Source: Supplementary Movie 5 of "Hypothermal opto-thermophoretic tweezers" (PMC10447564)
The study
The authors shine a low-power focused laser on a light-absorbing gold-coated glass surface to make a local temperature gradient, which pushes or pulls nearby particles and cells (thermophoresis). They cool the whole sample with a Peltier device and test how the surrounding temperature changes the behaviour of particles, cells and vesicles near the laser.

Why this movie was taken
It belongs to the tests on healthy human erythrocytes (red blood cells) in fluids of different salt strength. Here the cells are in isotonic phosphate buffered saline (PBS 0.5X), where they are disc-shaped. Two conditions are filmed, ambient temperature (about 27 °C) and cooled to 4 °C, with the same laser power (532 nm, 0.67 mW); which parts of the file show which condition is not certain from the frames available. Images are unlabelled transmitted-light views from a colour camera, without fluorescent markers; the orange tint is not a stain. The green crosshair marks the laser beam centre. Single view; scale bar 5 µm. Frame interval is not stated.

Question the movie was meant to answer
What happens to the position, shape and integrity of an isotonic red blood cell near the laser at each sample temperature?

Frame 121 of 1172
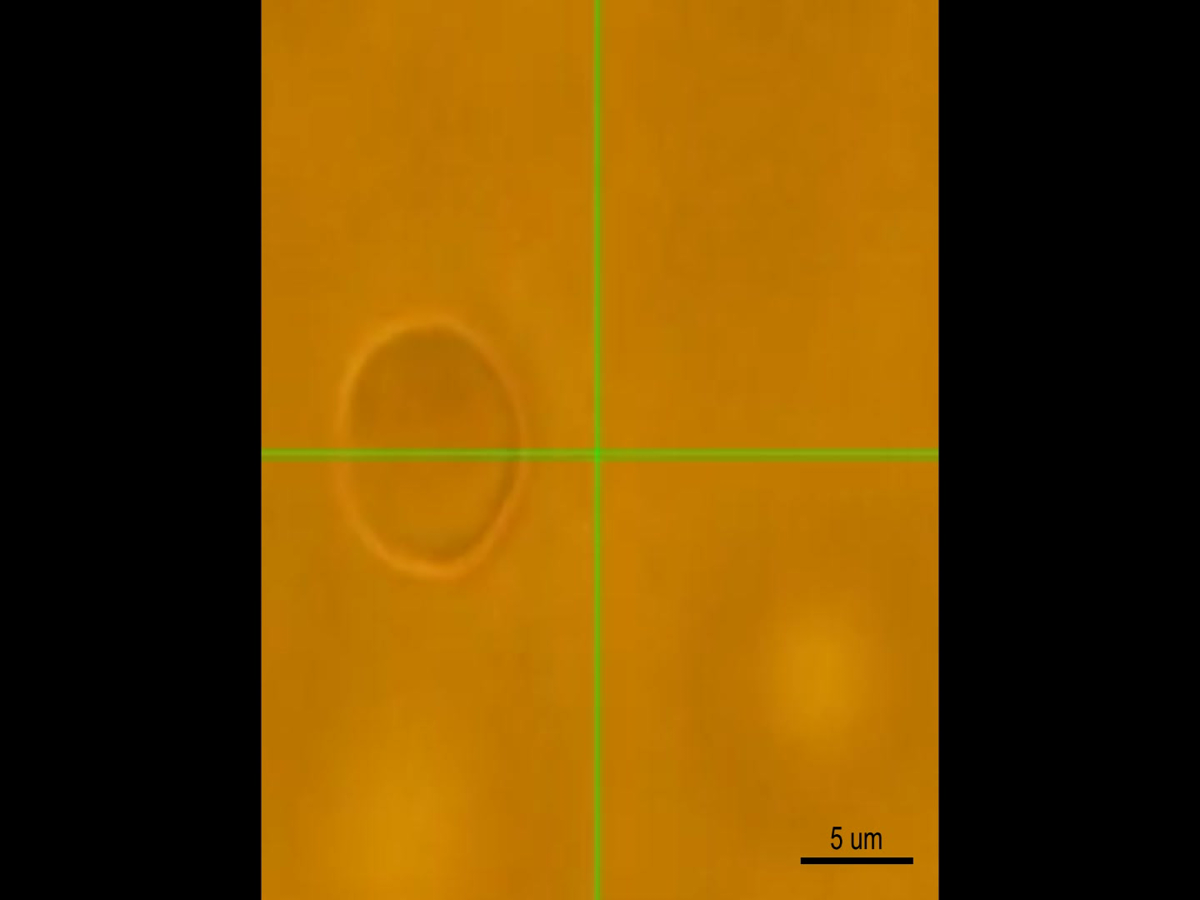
This is a human red blood cell, a soft bag of haemoglobin with no nucleus. Its lipid bilayer is anchored to a spectrin-actin skeleton, which normally lets it deform in capillaries and recover its disc shape. It cannot crawl, so directed travel here would have to come from outside forces: thermophoresis, acting through water and ions at its charged, sugar-coated surface, or fluid flow and optical forces. The opening card names this trial as 0.67 mW at 27 °C and announces rupture, so the question is how the cell reaches the beam and how its membrane fails. From other work, many dissolved molecules move toward warmth more readily when cooled (PMC7077373), and the spectrin network becomes disordered at 42–43 °C and denatures at 49–50 °C (PMC6526551). Haemoglobin also absorbs 532 nm light, so a cell reaching the beam could be heated directly.

For now the cell looks intact: its outline is smooth and continuous, without spicules, blebs or gaps, and its interior is darker than the medium, consistent with retained haemoglobin. It lies beside the beam centre, its nearest edge about 3 µm away, and no laser glow is visible yet. The oval outline is mostly picture stretching; allowing for that, the cell is nearly round and about 8 µm across, a normal disc seen face-on. Nothing suggests osmotic stress, in keeping with the authors' description of this buffer as isotonic, although no clear central dimple confirms the biconcave form.

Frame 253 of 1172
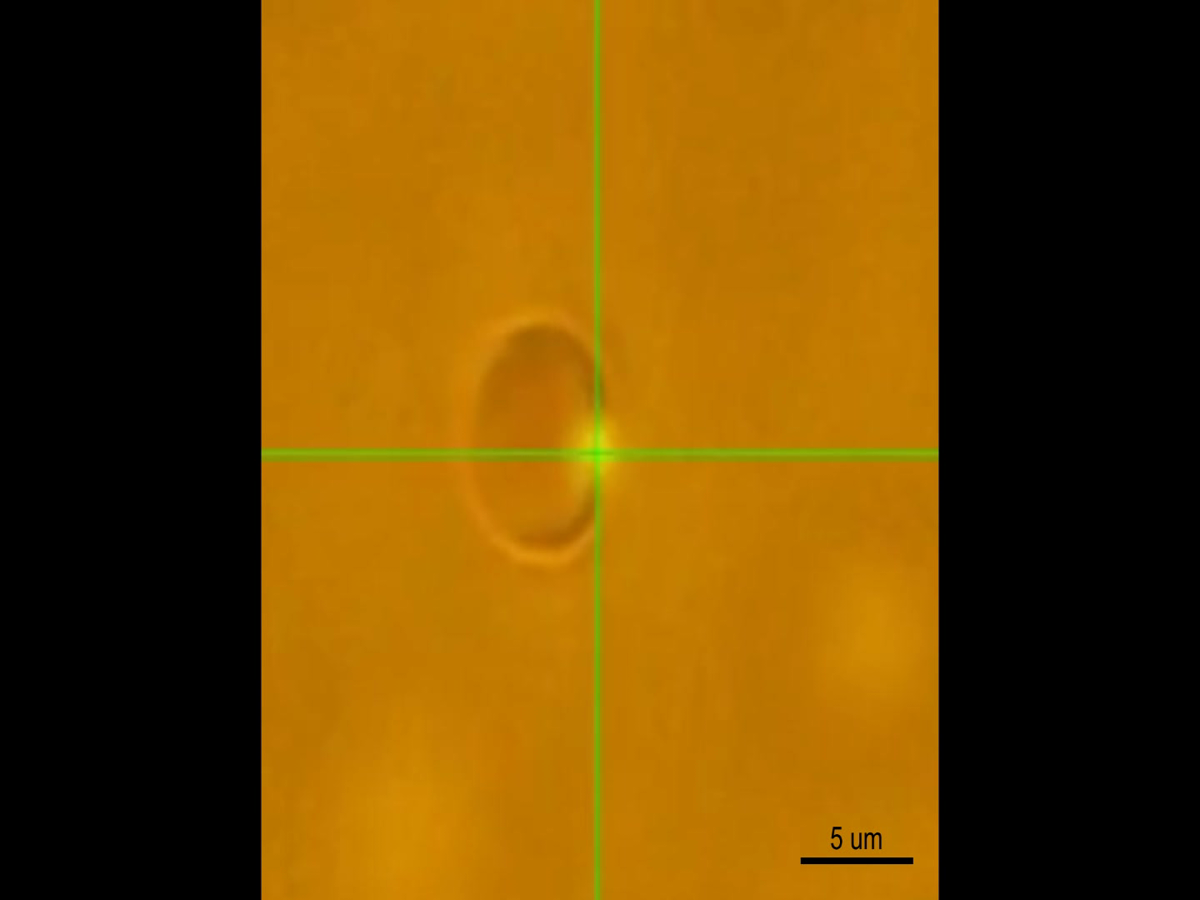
The red cell is being drawn to the laser-heated spot, as expected if it migrates toward warmth. The laser glow, absent before, comes on first; the cell barely moves initially, then speeds up as it nears the beam, its centre shifting about 4–5 µm until its leading rim meets the spot. Thermophoresis is the likely driver, but fluid flow may help: one out-of-focus body also shifts the same way, though away from the beam, while another hardly moves. Optical pull could add force at contact.

On contact the cell abruptly narrows along its travel axis, from about 8 to 6 µm, because its rear edge catches up with the nearly stopped front, and its interior darkens. The flexible disc is probably tilting up or folding, lengthening the light path through haemoglobin, although compression is possible. The visible outline remains continuous and the dark contents suggest no lysis, but glare hides the membrane at the beam.

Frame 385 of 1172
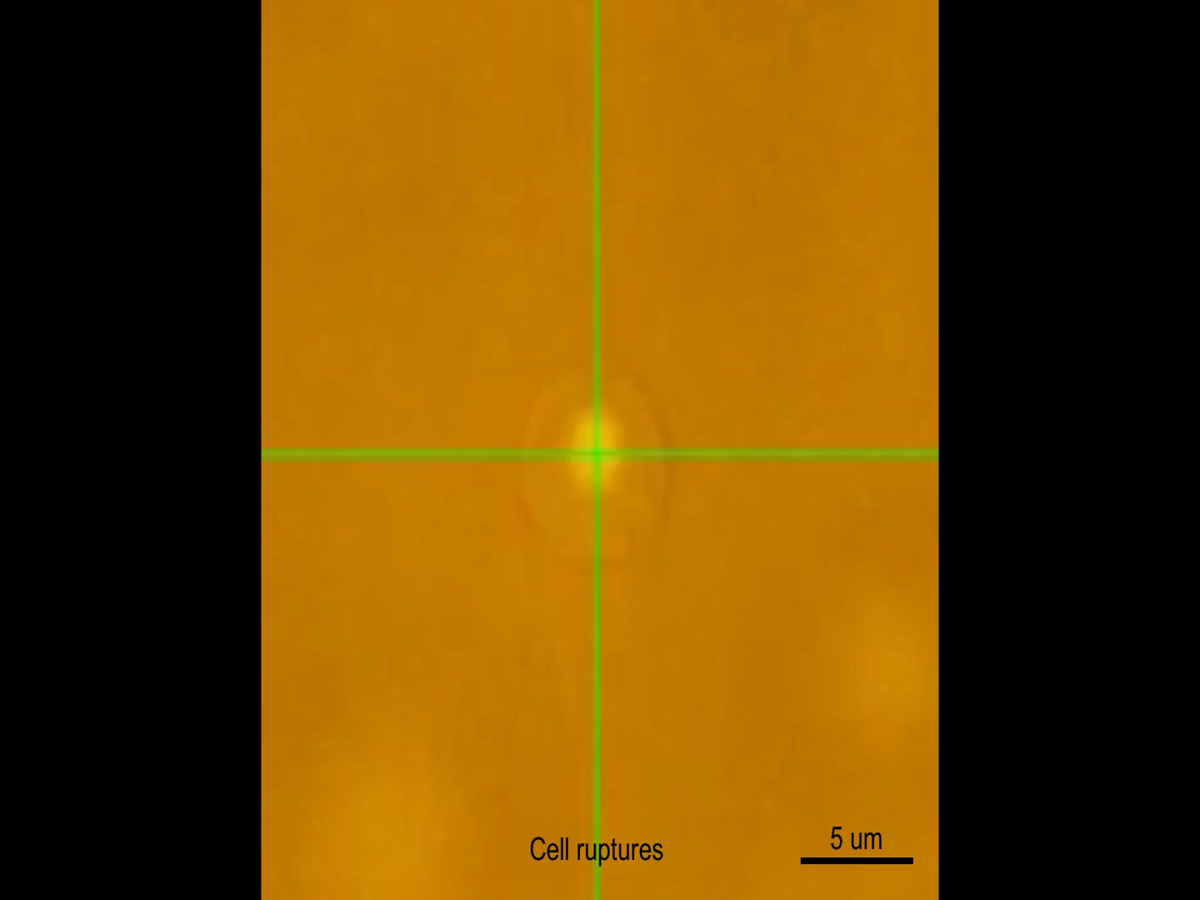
The red cell lyses at the beam, losing its haemoglobin and leaving a pale membrane ghost. Just after contact it still holds dark contents, bunched toward the beam with a paler rear margin, which fits tilting or local deformation. About 40 frames after the rim reaches the beam, roughly half the interior darkness goes within some ten frames (near frame 281). The rest fades by about frame 305, leaving a thin ring; the authors' caption confirms rupture. The glow dims while the dark cell covers it and recovers as the cell clears, probably because less haemoglobin absorbs or scatters the light.

Heat from the gold and from haemoglobin itself probably weakened the spectrin skeleton and opened the bilayer; the 27 °C sample leaves less margin below spectrin's denaturing range. No swelling or bursting into fragments is seen, so leakage through a hole or pores is likely, though the breach is hidden by glare. Allowing for picture stretching, the ghost becomes a circle about 6.6 µm across, smaller than the original 8 µm disc. The emptied membrane has probably rounded toward a sphere, although a disc seen at another tilt or focus could look similar. It still drifts about 1 µm until it surrounds the beam, so attraction outlasts lysis.

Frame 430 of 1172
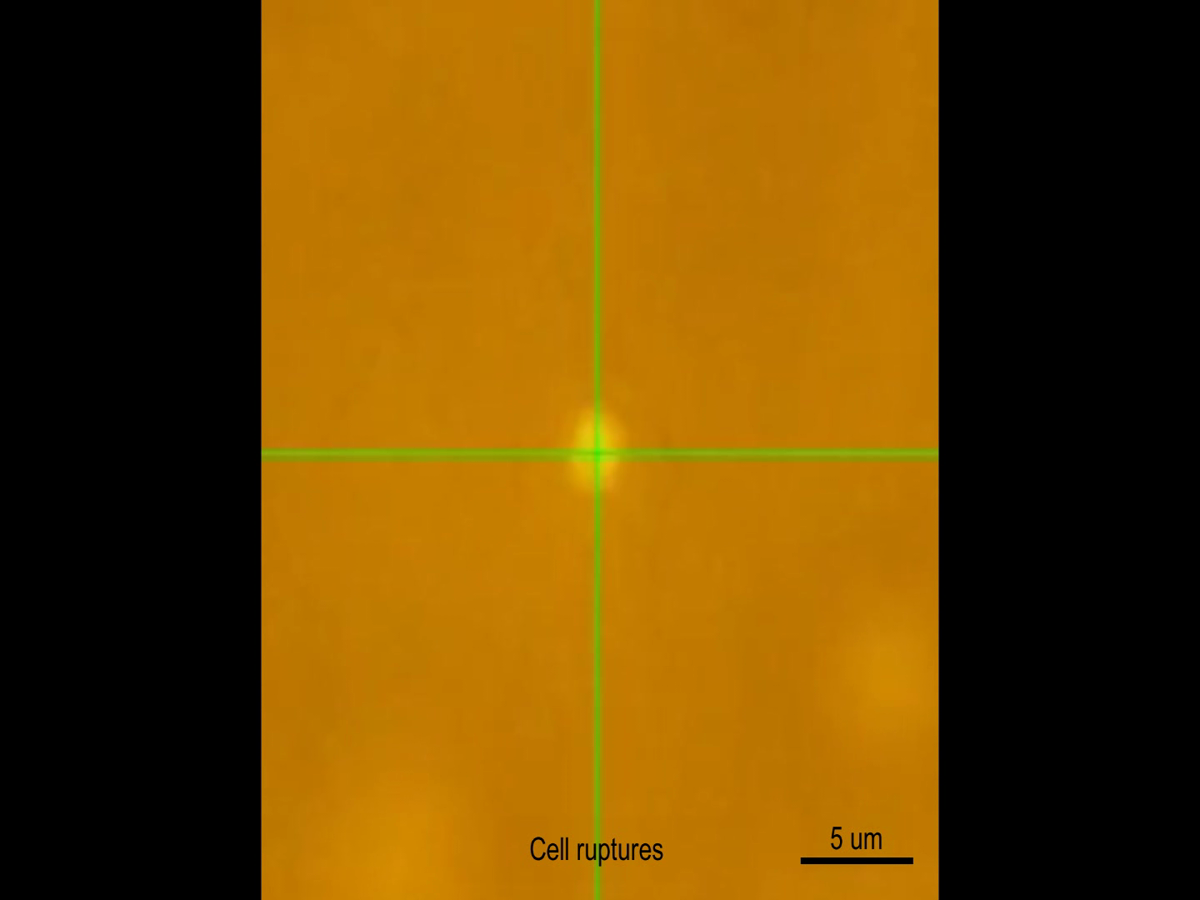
The ghost loses its last visible contrast while the beam stays on, until no complete outline can be followed around the glow. The rim holds until about frame 391 and then weakens in one step; the lower part goes and faint side arcs persist a little longer, at about the same distance from the beam. The remnant therefore disappears in place rather than visibly shrinking, bursting or being carried away. The step coincides with a refresh of the compressed video, so its suddenness need not be biological.

The interior already matched the buffer before this, so little haemoglobin was left to lose. What remains is a bilayer and skeleton only nanometres thick, which barely scatters transmitted light. The membrane may also have broken up, flattened on the warm gold or left focus, and disappearance does not prove it has dissolved. No dark contents return, so there is no sign of recovery. The out-of-focus bodies drift only slightly and are not drawn toward the spot, which argues against strong flow sweeping the ghost away.

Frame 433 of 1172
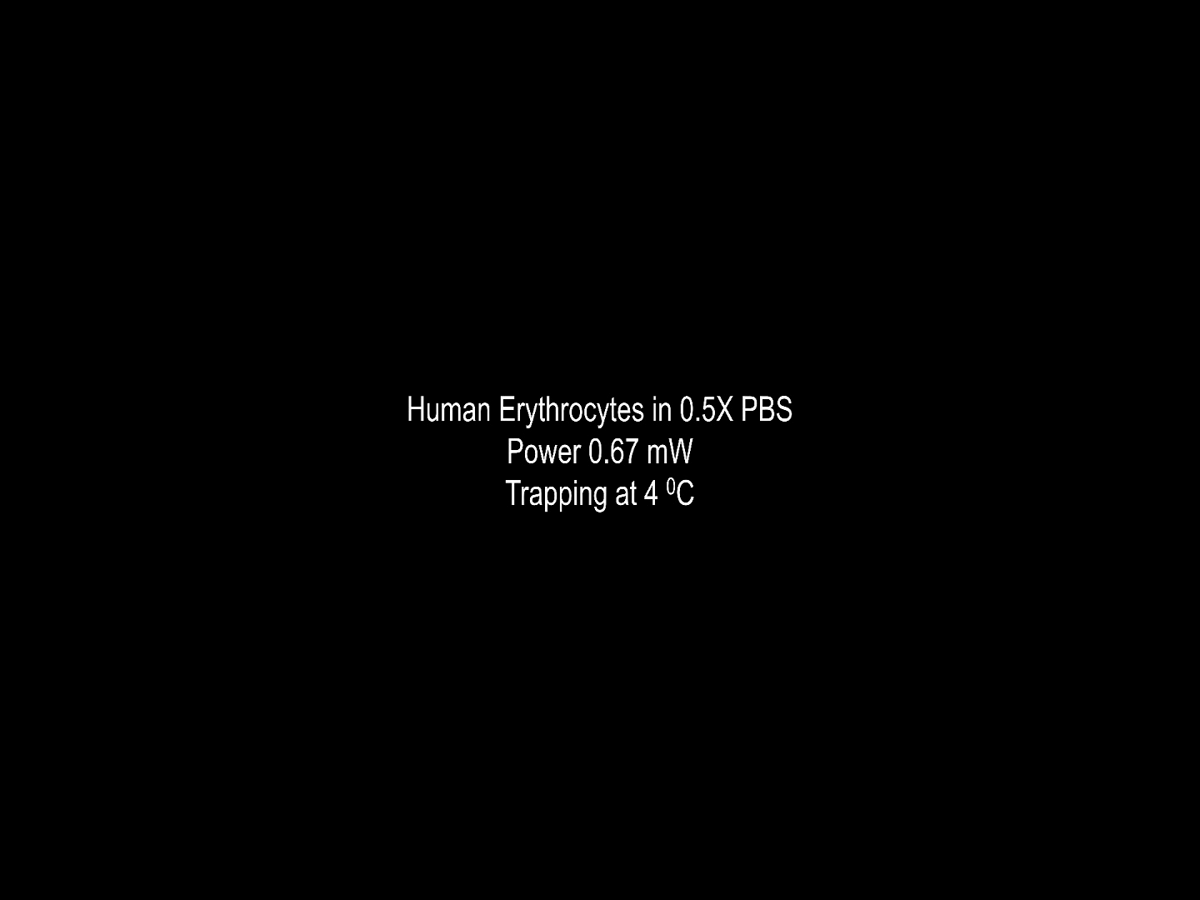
No red cell is visible now: the first trial ends with its ghost still undetectable around the lit beam, and a title card introduces erythrocytes in 0.5X PBS at 4 °C with the same 0.67 mW. The first trial's card gave 27 °C, so the ruptured cell was the ambient one and the planned contrast is sample temperature alone.

At equal power the laser should add a roughly similar temperature rise, so cooling would mainly lower the peak temperature by a little over 20 °C. If heat weakened the spectrin skeleton and bilayer, a cold cell should keep its haemoglobin at the beam; if direct optical damage dominated, cooling might protect it less. Attraction to warmth may strengthen in the cold, but water is nearly twice as viscous at 4 °C, which would slow the drift. These are predictions; a retained dark interior and intact rim would be the signs of survival.

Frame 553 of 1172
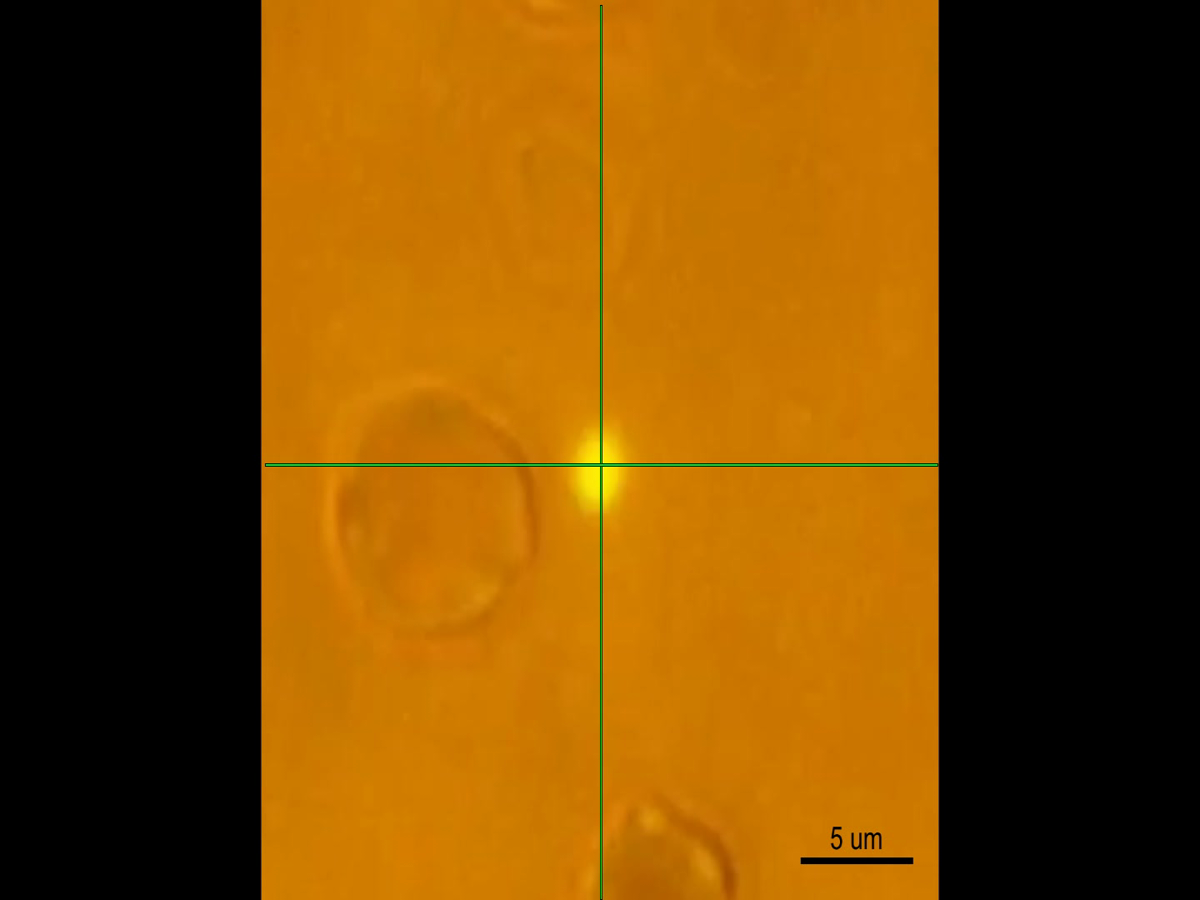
A different red cell is now exposed to the lit beam in the 4 °C trial and has not lysed. Its rim is continuous, without blebs or gaps, and its nearest edge lies about 3 µm from the beam centre, similar to the first cell's starting distance. The title card came just before, so this view cannot show whether the cell is already migrating.

Its interior is darker than the buffer by about as much as the first cell's was at the start, so it probably carries a normal haemoglobin load. The light and dark patches near the rim, and its paler look beside the partly visible neighbour, could come from focus, tilt or uneven thickness. Allowing for picture stretching, it is nearly round and about 8.4 µm across, again a disc seen face-on. The laser glow looks brighter than in the first trial despite the same stated power; focus or exposure could explain that, but equal heating is taken from the card rather than seen. Survival at the hottest point remains untested.

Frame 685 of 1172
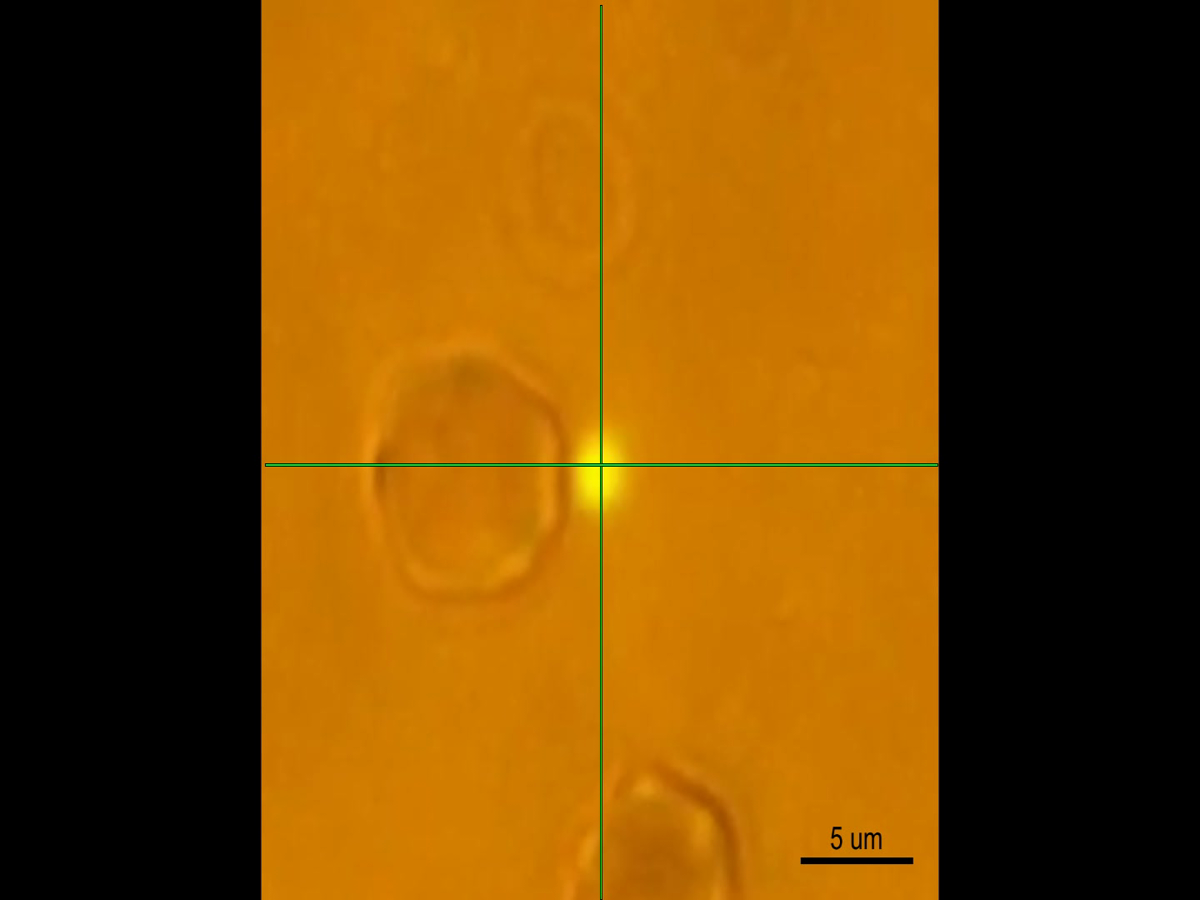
The cold cell is migrating toward the heated spot and remains intact. An early shift is shared with its neighbour and the out-of-focus body, so that is probably bulk drift or stage movement. Only the cell then keeps closing on the beam, its gap shrinking from about 3 to 1.6 µm while the neighbour hardly moves. This selective approach supports thermophoresis over general drift, although local flow or optical pull remains possible.

Attraction therefore persists at 4 °C. The cell advances steadily but covers less ground than the first cell did over a similar number of frames; thicker cold water could slow it, but the timing of laser onset and the frame interval make the comparison uncertain.

Its outline becomes more angular, with flatter sides and a crisper rim, perhaps through slight tilting, mild membrane deformation or a focus change. The interior does not fade and the rim stays continuous, so there is no sign of haemoglobin leakage. Direct contact, where the first cell ruptured, is still to come.

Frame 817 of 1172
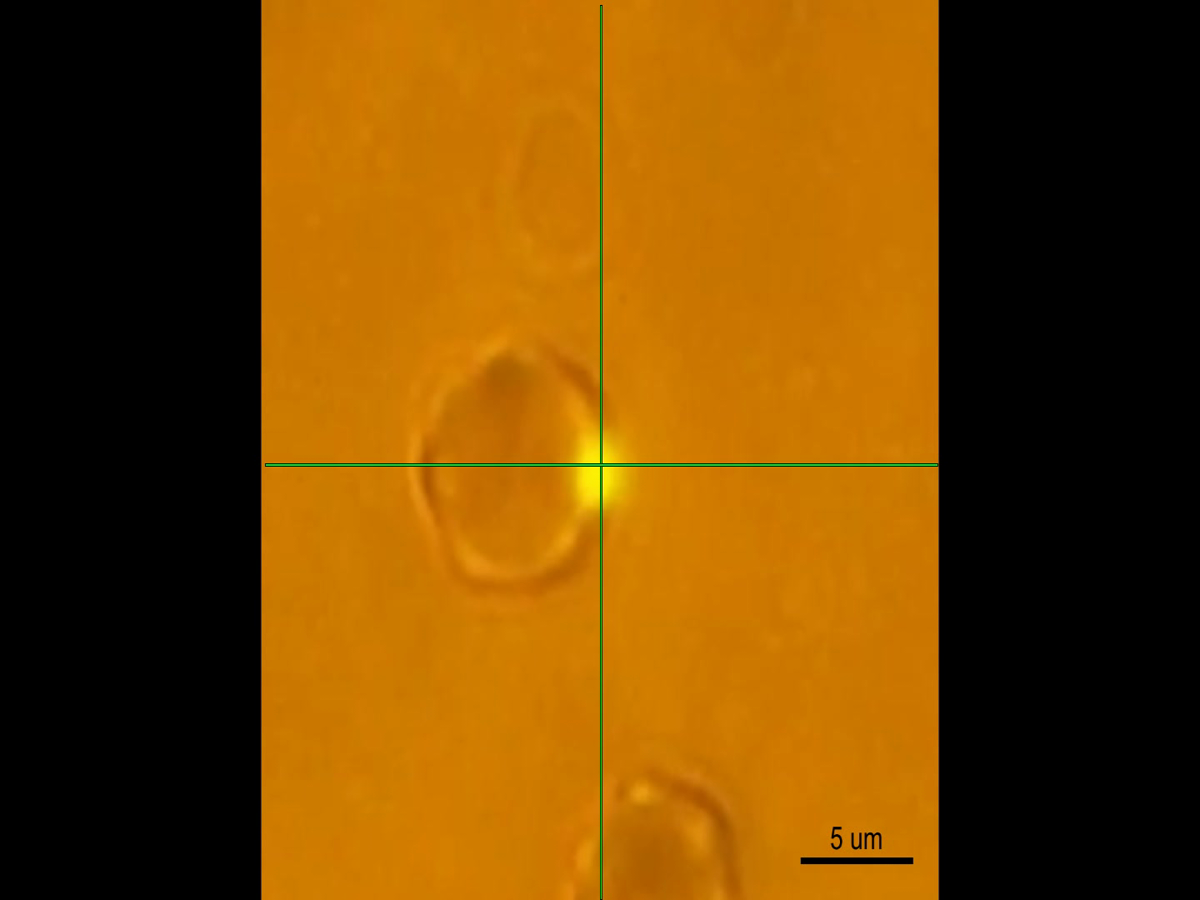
The cold red cell reaches the heated spot and stays intact there, at the kind of contact where the first cell darkened, narrowed and lysed. It advances about 2 µm until its leading rim meets the beam centre, and then both edges nearly stop. The neighbour stays put and the out-of-focus body shifts slightly the other way, which strengthens the case for a selective attraction over bulk drift. The stall may reflect drag or weak adhesion at the gold, or optical forces on the rim.

During contact the near side briefly forms a blunt corner toward the beam, then rounds into a smoother oval, narrower toward one end, with a dark patch persisting there. The interior darkens by nearly half, much as the first cell's did on contact, but the width changes little. A slight tilt or elastic bending of the spectrin-supported membrane, lengthening the light path through haemoglobin, would explain this without any loss of contents. Darkening on contact therefore does not by itself signal coming rupture. A cooler peak temperature probably protects the skeleton, although glare hides the contact site and later failure remains possible.

